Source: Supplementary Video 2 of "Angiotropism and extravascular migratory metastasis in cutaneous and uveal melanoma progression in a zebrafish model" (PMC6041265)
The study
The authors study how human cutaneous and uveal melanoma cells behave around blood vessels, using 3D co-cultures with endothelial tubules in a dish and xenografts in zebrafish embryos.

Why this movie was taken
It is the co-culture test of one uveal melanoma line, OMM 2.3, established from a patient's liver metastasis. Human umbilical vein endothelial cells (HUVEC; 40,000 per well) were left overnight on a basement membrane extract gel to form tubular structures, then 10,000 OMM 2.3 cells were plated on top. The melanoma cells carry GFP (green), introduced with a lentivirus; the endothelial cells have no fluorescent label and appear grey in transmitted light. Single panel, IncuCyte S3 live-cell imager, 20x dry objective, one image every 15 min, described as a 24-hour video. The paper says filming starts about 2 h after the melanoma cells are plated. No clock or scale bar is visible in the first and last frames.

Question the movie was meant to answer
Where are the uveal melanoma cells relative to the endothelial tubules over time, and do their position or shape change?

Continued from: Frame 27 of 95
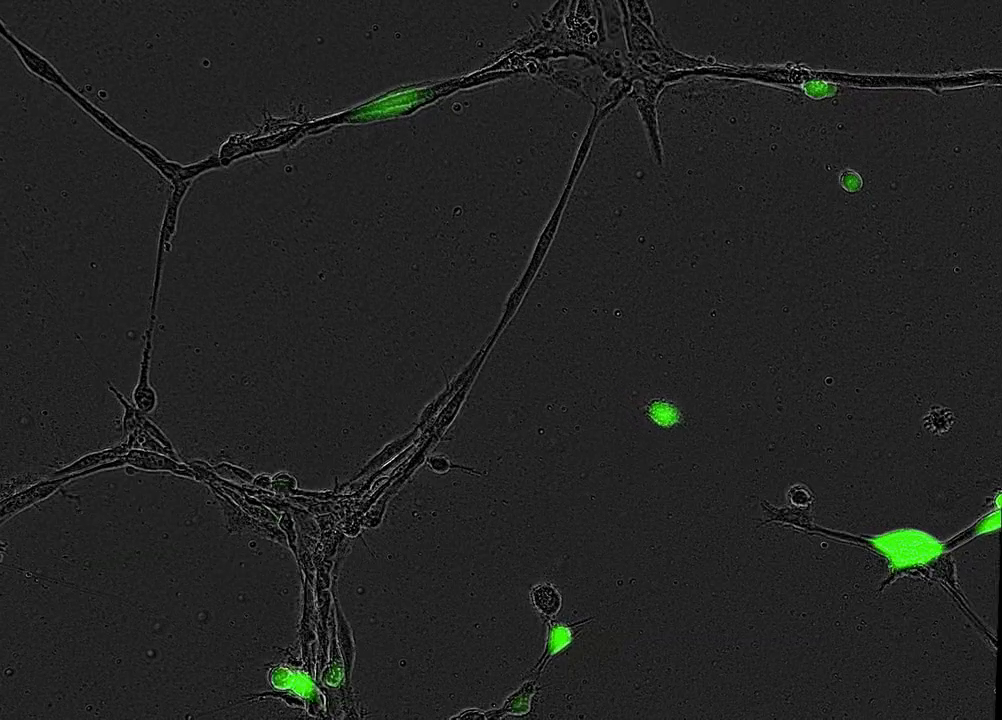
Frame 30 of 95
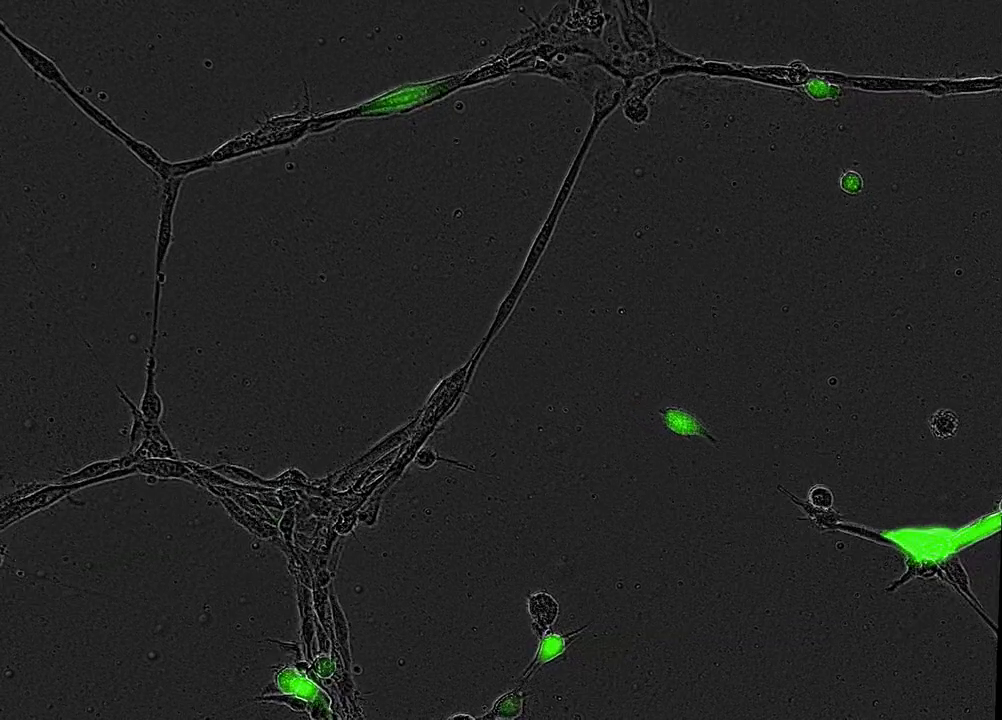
The OMM 2.3 cell on open gel near the severed cord now polarises: within 15 min it extends a thin process toward the cord and, over 45 min, narrows into a spindle whose body follows. It moves several times farther than nearby particles and the unlabelled round cell, so active, probably actin-driven, traction now outweighs the gel drag left open in note 27. The HUVEC tip re-extends a filopodium along almost the same line toward it, even as the cord keeps retracting. Matrix strained by the HUVECs could align both, but a soluble cue is equally possible. Another melanoma cell on open gel stays round and still.

At the branch point, the bright melanoma mass goes from compact to triangular, extending along the severed cord and the opposite arm until its GFP meets the neighbouring melanoma cell's. That favours gripping several strands over simple squeezing.

The HUVEC sprout from the upper junction collapses into a rounded knob, so it was a transient protrusion. The melanoma spindle on the upper cord stays aligned.

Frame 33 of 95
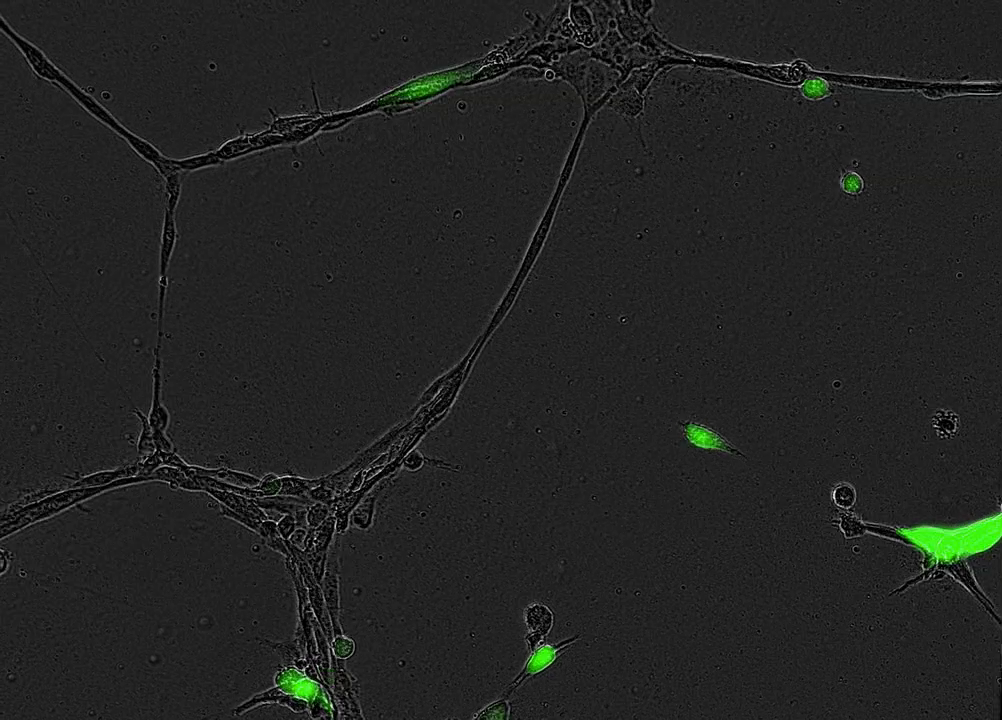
The OMM 2.3 cell on open gel keeps migrating as a polarised spindle, but its target is receding. Over 45 minutes it lengthens its leading process toward the severed HUVEC cord and its body follows, fastest in the first 15, while a melanoma cell farther off stays still. The endothelial tip meanwhile collapses its filopodium into a ruffled knob and retracts, dragging its round passenger, so the gap widens. The HUVECs' earlier reaching was thus brief, whereas the melanoma cell's polarity persists, probably guided by strained matrix or a soluble cue.

Near the lower edge a second melanoma cell that began on bare gel becomes a spindle along the strand leading to the lower cord, and is drawn along it with an unlabelled round cell attached, so traction through the strand may add to its own crawling.

Contact does not guarantee stable spreading: the melanoma cell on the upper right cord, reported as flattening in note 27, rounds up within 15 min. The upper-cord spindle stays aligned and shifts toward the junction, partly carried by the cord. A weakly GFP-positive round cell crosses the lower cord without spreading.

At the upper junction the HUVEC knob re-spreads as a thin web. Fresh weak GFP in the lower-left node could be the faded cell re-rounding.

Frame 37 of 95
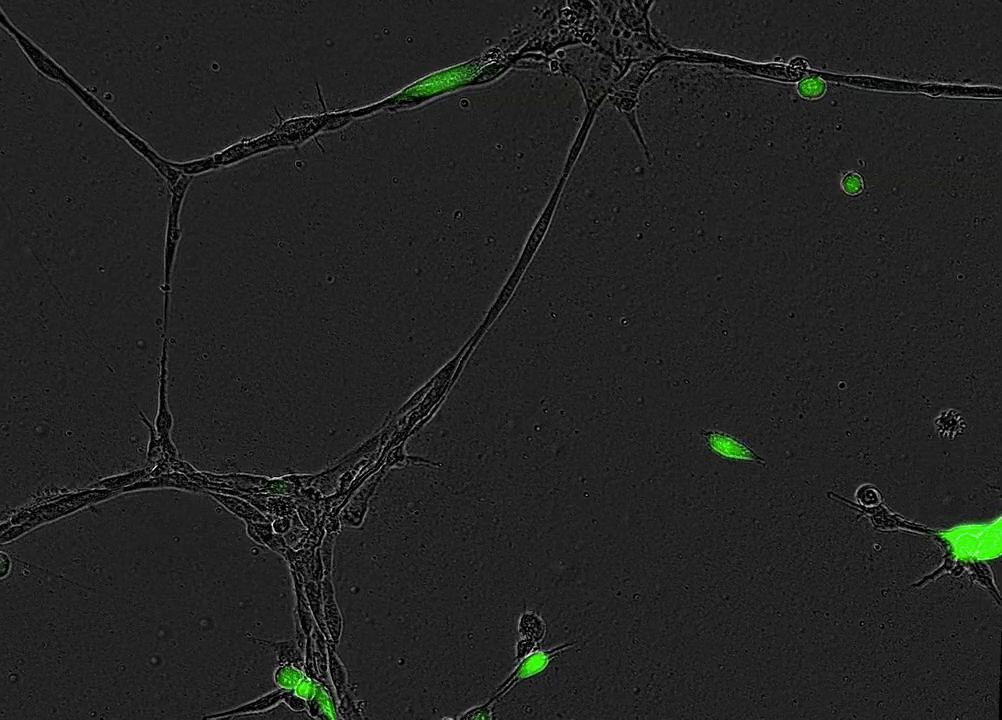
The OMM 2.3 spindle on open gel keeps crawling toward the severed HUVEC cord with its pointed end leading, moving several times farther than nearby particles while the round melanoma cell farther off stays put. The HUVEC tip slides back as a blunt knob for most of the hour, then within 15 min extends a thin, straight process toward the spindle. This narrows the gap despite the cord's recoil, so the HUVEC reaching that note 33 called brief is better described as intermittent. Repeated protrusion along one line fits guidance by strained matrix, but mutual soluble cues remain possible. The bright melanoma mass is drawn farther along the shortening cord.

On the lower cord, the weakly GFP-positive cell that note 33 said did not spread flattens against the endothelium and its GFP fades, probably as its cytoplasm thins. Nearby, the bright melanoma mass resolves into rounded bodies; rounding of clustered cells or division could explain this.

At the upper junction, the HUVEC web draws into a tapered process again. The melanoma cell on the upper right cord stays round.

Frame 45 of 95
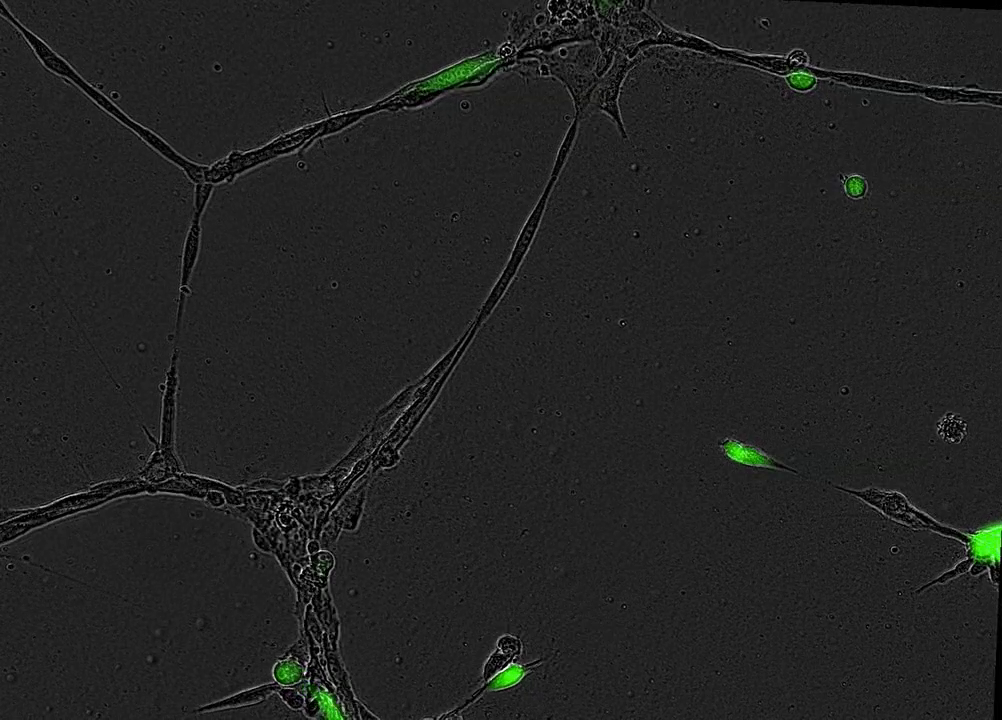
The migrating OMM 2.3 spindle interrupts its crawl with what looks like an attempted division, then resumes on the same line. It withdraws its process and becomes a bright sphere within 30 minutes, turns oval, shows a cleft 15 minutes later, and respreads over the next 45 minutes. That order fits mitotic rounding and furrowing, but two separate daughters never appear, so overlapping daughters or furrow regression both remain possible. A faint line toward the HUVEC tip persists; retraction fibres or aligned matrix could have preserved the cell's polarity. Its new process now almost meets the endothelial process.

The unlabelled round passenger flattens into the severed cord, which fits a late-incorporating HUVEC, and the cord's tip tapers and holds facing the melanoma cell. The left upper junction is pulled inward as its cords continue remodelling.

On the upper right cord, the round melanoma cell settles into a low dome, so its loss of spreading was partly reversible. The isolated melanoma cell on gel stays round. A weakly GFP-positive round cell emerges below the lower-left node, possibly the faded cell re-rounding.

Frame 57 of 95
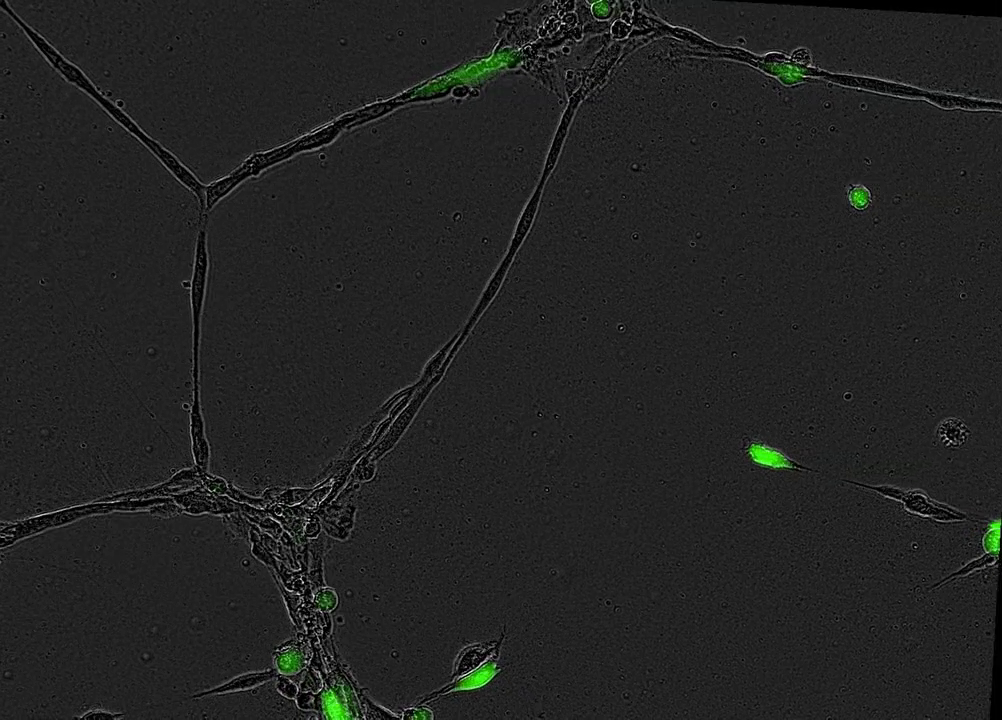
The migrating OMM 2.3 cell and the HUVEC it faces still have not clearly met after three hours, although note 45 had them almost touching. Both shift slowly the same way, in line and with a nearly constant gap, farther than nearby particles. The melanoma cell covers only about one cell width, far less than in its earlier crawl. This fits linkage through a fine process or strained matrix, with the melanoma cell perhaps following or partly towed. The HUVEC's far end narrows and seems to part from the bright melanoma mass, leaving a bipolar cell. That mass had sent a GFP-positive process along the cord, but now withdraws it and looks rounder.

On the upper right cord, the domed melanoma cell flattens and elongates along the endothelium, so its spreading recovers over hours. The upper-cord spindle lengthens, then shortens, staying aligned beside the junction. Another GFP-positive cell comes into view at the top of that junction and stays round among the HUVECs. The isolated cell on gel remains round.

HUVEC tension still reshapes the network: the left vertical span's foot slides toward the lower node, probably by cords zipping together, and webs at the upper junction consolidate.

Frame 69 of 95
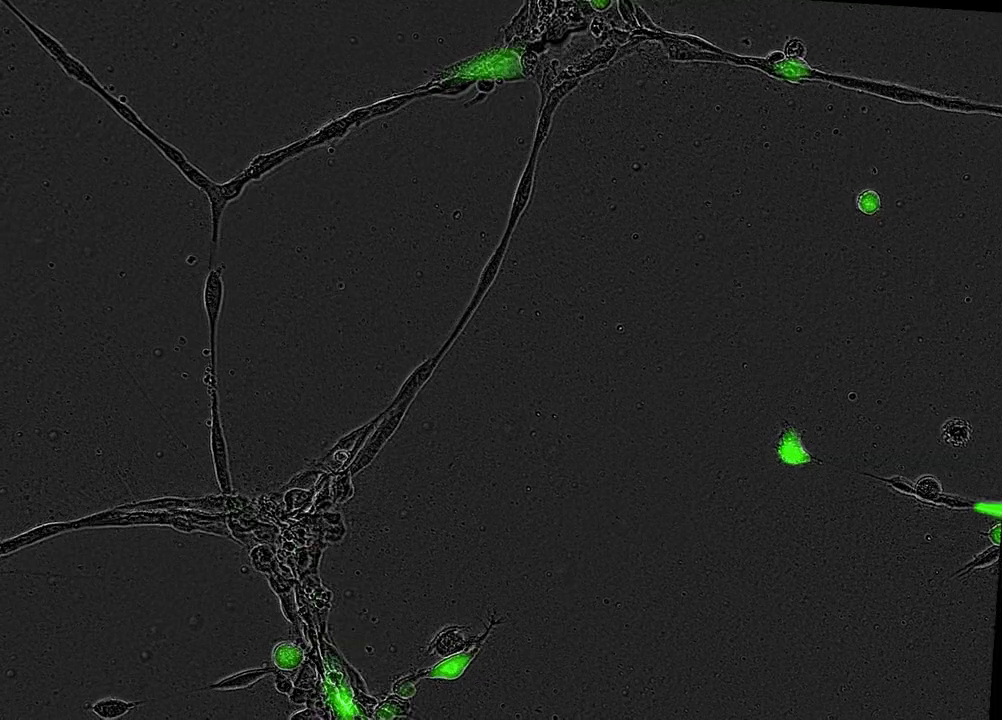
The migrating OMM 2.3 cell loses its single axis without reaching the endothelium. Over three hours its body shortens, and midway it puts out a second, sideways protrusion that makes it triangular, while a fine process still points at the HUVEC. It still creeps forward about one cell width, as in the previous three hours, and the HUVEC tip recedes about as far, so the gap is unchanged. Competing adhesions could explain the altered shape, but not a slowdown, since the pace is the same. The round passenger that had flattened into this HUVEC bulges out again, so its incorporation was not stable. At the HUVEC's far end, a GFP-positive process from the bright melanoma mass repeatedly extends and withdraws, so the parting in note 57 was not lasting.

The weakly GFP-positive round cell below the lower-left node fades over about two hours as its smooth outline turns small and lumpy. Death with loss of cytoplasm would fit, but cover by neighbouring cells or a change of focus could do the same.

Tension keeps remodelling the HUVEC network: the left vertical span's top thins to a thread but holds, and its foot and both main nodes shift. The aligned melanoma cell on the upper cord shortens and broadens against the junction but stays attached, while the isolated cell on gel remains round.

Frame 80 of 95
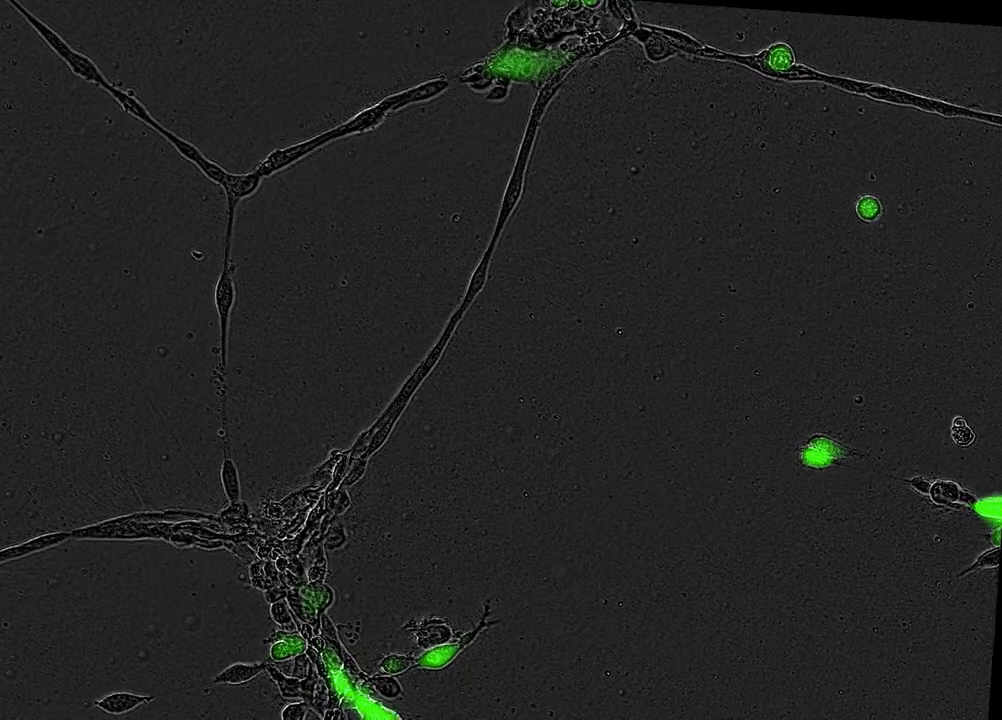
The network loses attachments while the melanoma cells on it divide and adjust. Beside the lower cord, an OMM 2.3 cell that has been a GFP-positive sphere turns oval and 15 minutes later is split by a sharp cleft into two bodies, which stay paired. That order strongly suggests mitosis, here while attached to endothelium. Above it, weak GFP returns where the round cell faded in note 69, in a larger body, so either that loss was not lysis or another dim melanoma cell has moved in.

On the upper cord, the aligned melanoma cell withdraws its tapered end and spreads, dimmer, across the junction. In the last 30 minutes a gap opens behind it and the HUVEC cord is left with a blunt end. Tension probably broke the link there, but whether the melanoma cell's withdrawal caused or followed it is unclear. On the left vertical span, HUVECs draw apart toward opposite ends, leaving a beaded thread.

The migrating melanoma cell compacts for about 90 minutes, then extends a new process toward the HUVEC, so the loss of axis in note 69 was temporary. Its body advances several times farther than a nearby particle, yet the HUVEC shortens and recedes, keeping the gap similar. An unlabelled blebbing cell nearby shrinks slightly, through early death or a reversible contraction.

The melanoma cell on the upper right cord rounds up again within an hour, while the bright mass in the lower cord lengthens along it. The isolated cell on gel stays round.

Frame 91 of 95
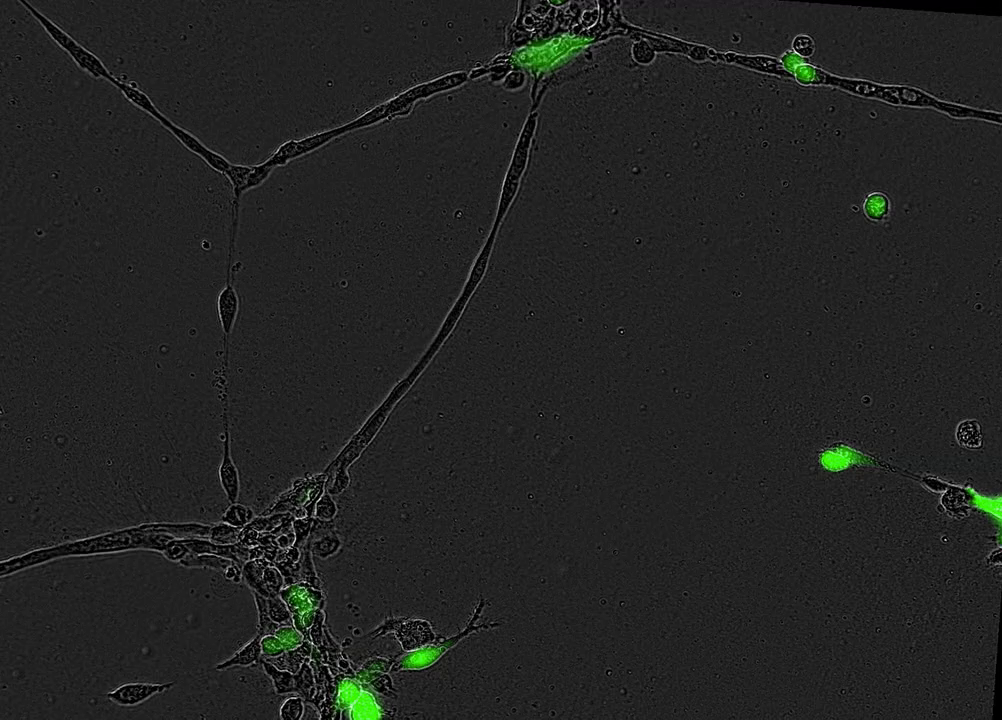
The migrating OMM 2.3 cell now appears to reach the endothelium. Its process toward the HUVEC lengthens for about an hour, then spans the gap within about 30 minutes and persists for over an hour as a continuous thread. The melanoma cell's body advances more than a nearby particle, favouring active protrusion, although the HUVEC tip also points at it. Whether junctions form cannot be judged, and the isolated melanoma cell on gel still stays round. The unlabelled blebbing cell that shrank in note 80 regains its size, so it was probably not dying.

On the upper right cord, the rounding in note 80 now looks mitotic: the melanoma cell elongates, a boundary crosses it, and two GFP-positive bodies remain side by side. The unlabelled round body beside them is unexplained. In the lower cord, the GFP-positive body that reappeared below the node brightens and then resolves into several rounded bodies, through division or separation of overlapping cells; the bright mass below it does the same.

The break reported in note 80 is repaired, as HUVECs extend back to the upper junction. Meanwhile the central span thins to a thread below the melanoma cell spread there, suggesting tension is being redistributed. The left span's beaded thread holds.

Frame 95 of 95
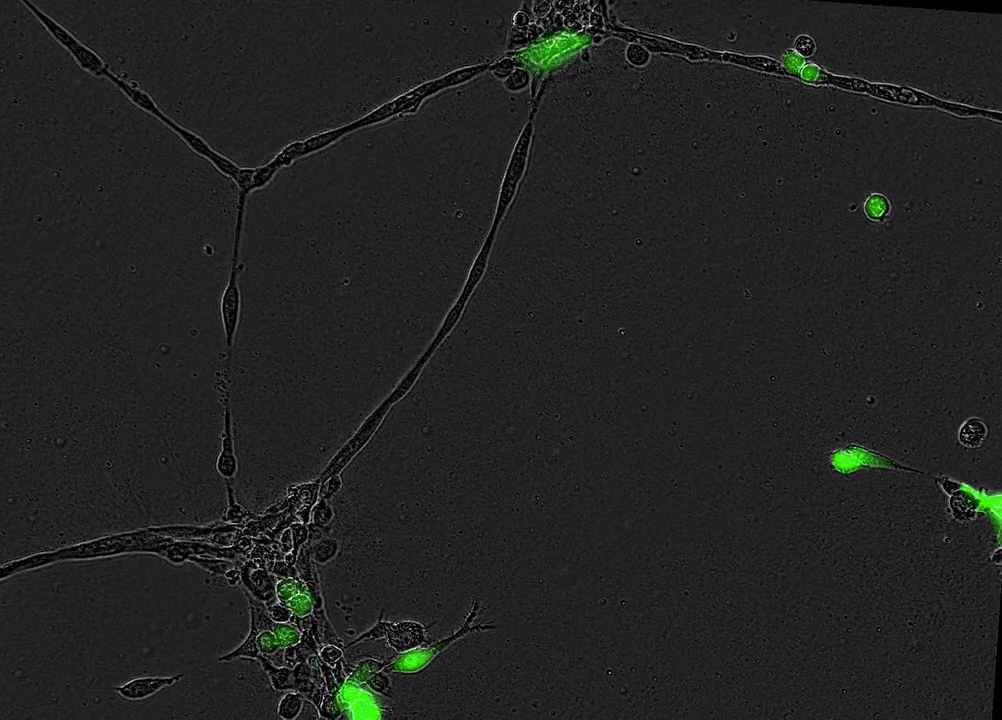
The contact reported in note 91 proves fragile. The OMM 2.3 process stays joined to the HUVEC for about 45 minutes, then thins and seems to end short of it in the last 15. Meanwhile the HUVEC compacts beside the bright melanoma mass, whose GFP-positive edge advances over it, and recedes farther than the migrating melanoma cell advances. Endothelial retraction probably outpulled a weak adhesion, though the finest thread could persist unseen. A nearby particle drifts the same way about half as far as the melanoma body, so gel traction contributes to its movement.

On the upper right cord, the two GFP-positive bodies stay paired and their cleft sharpens, supporting division. In the lower cord, the pair that cleaved in note 80 shows its two lobes clearly again, so its daughters have not fused; the dim group above it settles into two rounded bodies, which fits division or overlapping cells. The left HUVEC span holds.

At the end, most melanoma cells in view sit on or beside endothelium, either aligned, spread across junctions or rounded, whereas the isolated cell never spread. Active crawling, HUVEC traction and chance landing all contributed; entry between HUVECs cannot be judged.

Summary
HUVECs hold a network of cords under tension, probably through actomyosin pulling on junctions and matrix. OMM 2.3 melanoma cells meet it by crawling, by being hauled in or by landing on it. Times are from filming start, about 2 h after plating. At 0 h the GFP-positive cells are nearly all round. By 2 h one HUVEC link has snapped, its recoiling cord carries attached melanoma cells, and one melanoma cell that began against the lower cord has flattened along it (it rounds up again at 4 h). The large-mesh melanoma cell spreads on gel at 2.5 h, touches the upper cord by 3.25 h and lies along it as a spindle by 5.75 h. Another polarises at about 7 h and crawls toward the severed cord, pauses in a division-like rounding at about 10 h, resumes by 11 h at a slower pace, and makes an apparent contact at about 21.25 h that lasts some 2 h. A third gel-borne cell becomes a spindle on a strand beside the lower cord by 8 h. Meanwhile HUVECs compact their nodes, close a small mesh, and thin, break and repair links. By 23.5 h the melanoma cells along cords and at nodes include spread, rounded and apparently dividing cells.

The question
Partly answered. Melanoma cells become more closely associated with the endothelium: several begin on bare gel (frame 1), and most in view end on or beside cords (frame 95). The clearest case is one cell going from round to triangular to an aligned spindle (frames 1, 14, 24, 27 and 45), later broadening across a junction. Shape change is neither uniform nor permanent: cells on cords spread and round up again (frames 9, 17, 27, 33, 80), and one isolated cell stays round throughout. Transmitted light cannot show whether cells lie outside, between or inside HUVECs, and a flattened cell's GFP can become too faint to recognise (frame 11). With few cells and no HUVEC-free control, attraction is not proven.

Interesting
First, HUVEC traction relocates melanoma cells: the recoiling cord carries its passengers, and nearby particles drift the same way. Even the crawling cell, which travels about eight cell widths, crosses gel whose particles drift nearly three. Association may therefore be partly mechanical. I am fairly confident; tracking beads in the gel, with and without myosin inhibition in HUVECs alone, would separate hauling from crawling.

Second, the crawling cell resumes its heading after a division-like rounding, facing a HUVEC that intermittently protrudes along the same line. Aligned matrix, soluble cues or retraction fibres, which guide respreading after mitosis in other cells (PMC7614879), could preserve direction. The return is clear in this one cell, the cause unknown. Matrix imaging, laser cutting of the gel between the cells and a nuclear marker would test it.

Third, melanoma cells vary in spreading: one spreads on gel before contact, another never does, and some on cords round up reversibly. Differences in integrins, viability or cell cycle could explain this; rounding preceded apparent division on the upper right cord (frames 80 to 91) and beside the lower cord (frames 69 to 72). Melanoma cells thus seem to divide while attached to endothelium. I am moderately sure; FUCCI, a death dye, integrin blocking and HUVEC-free gels would help.

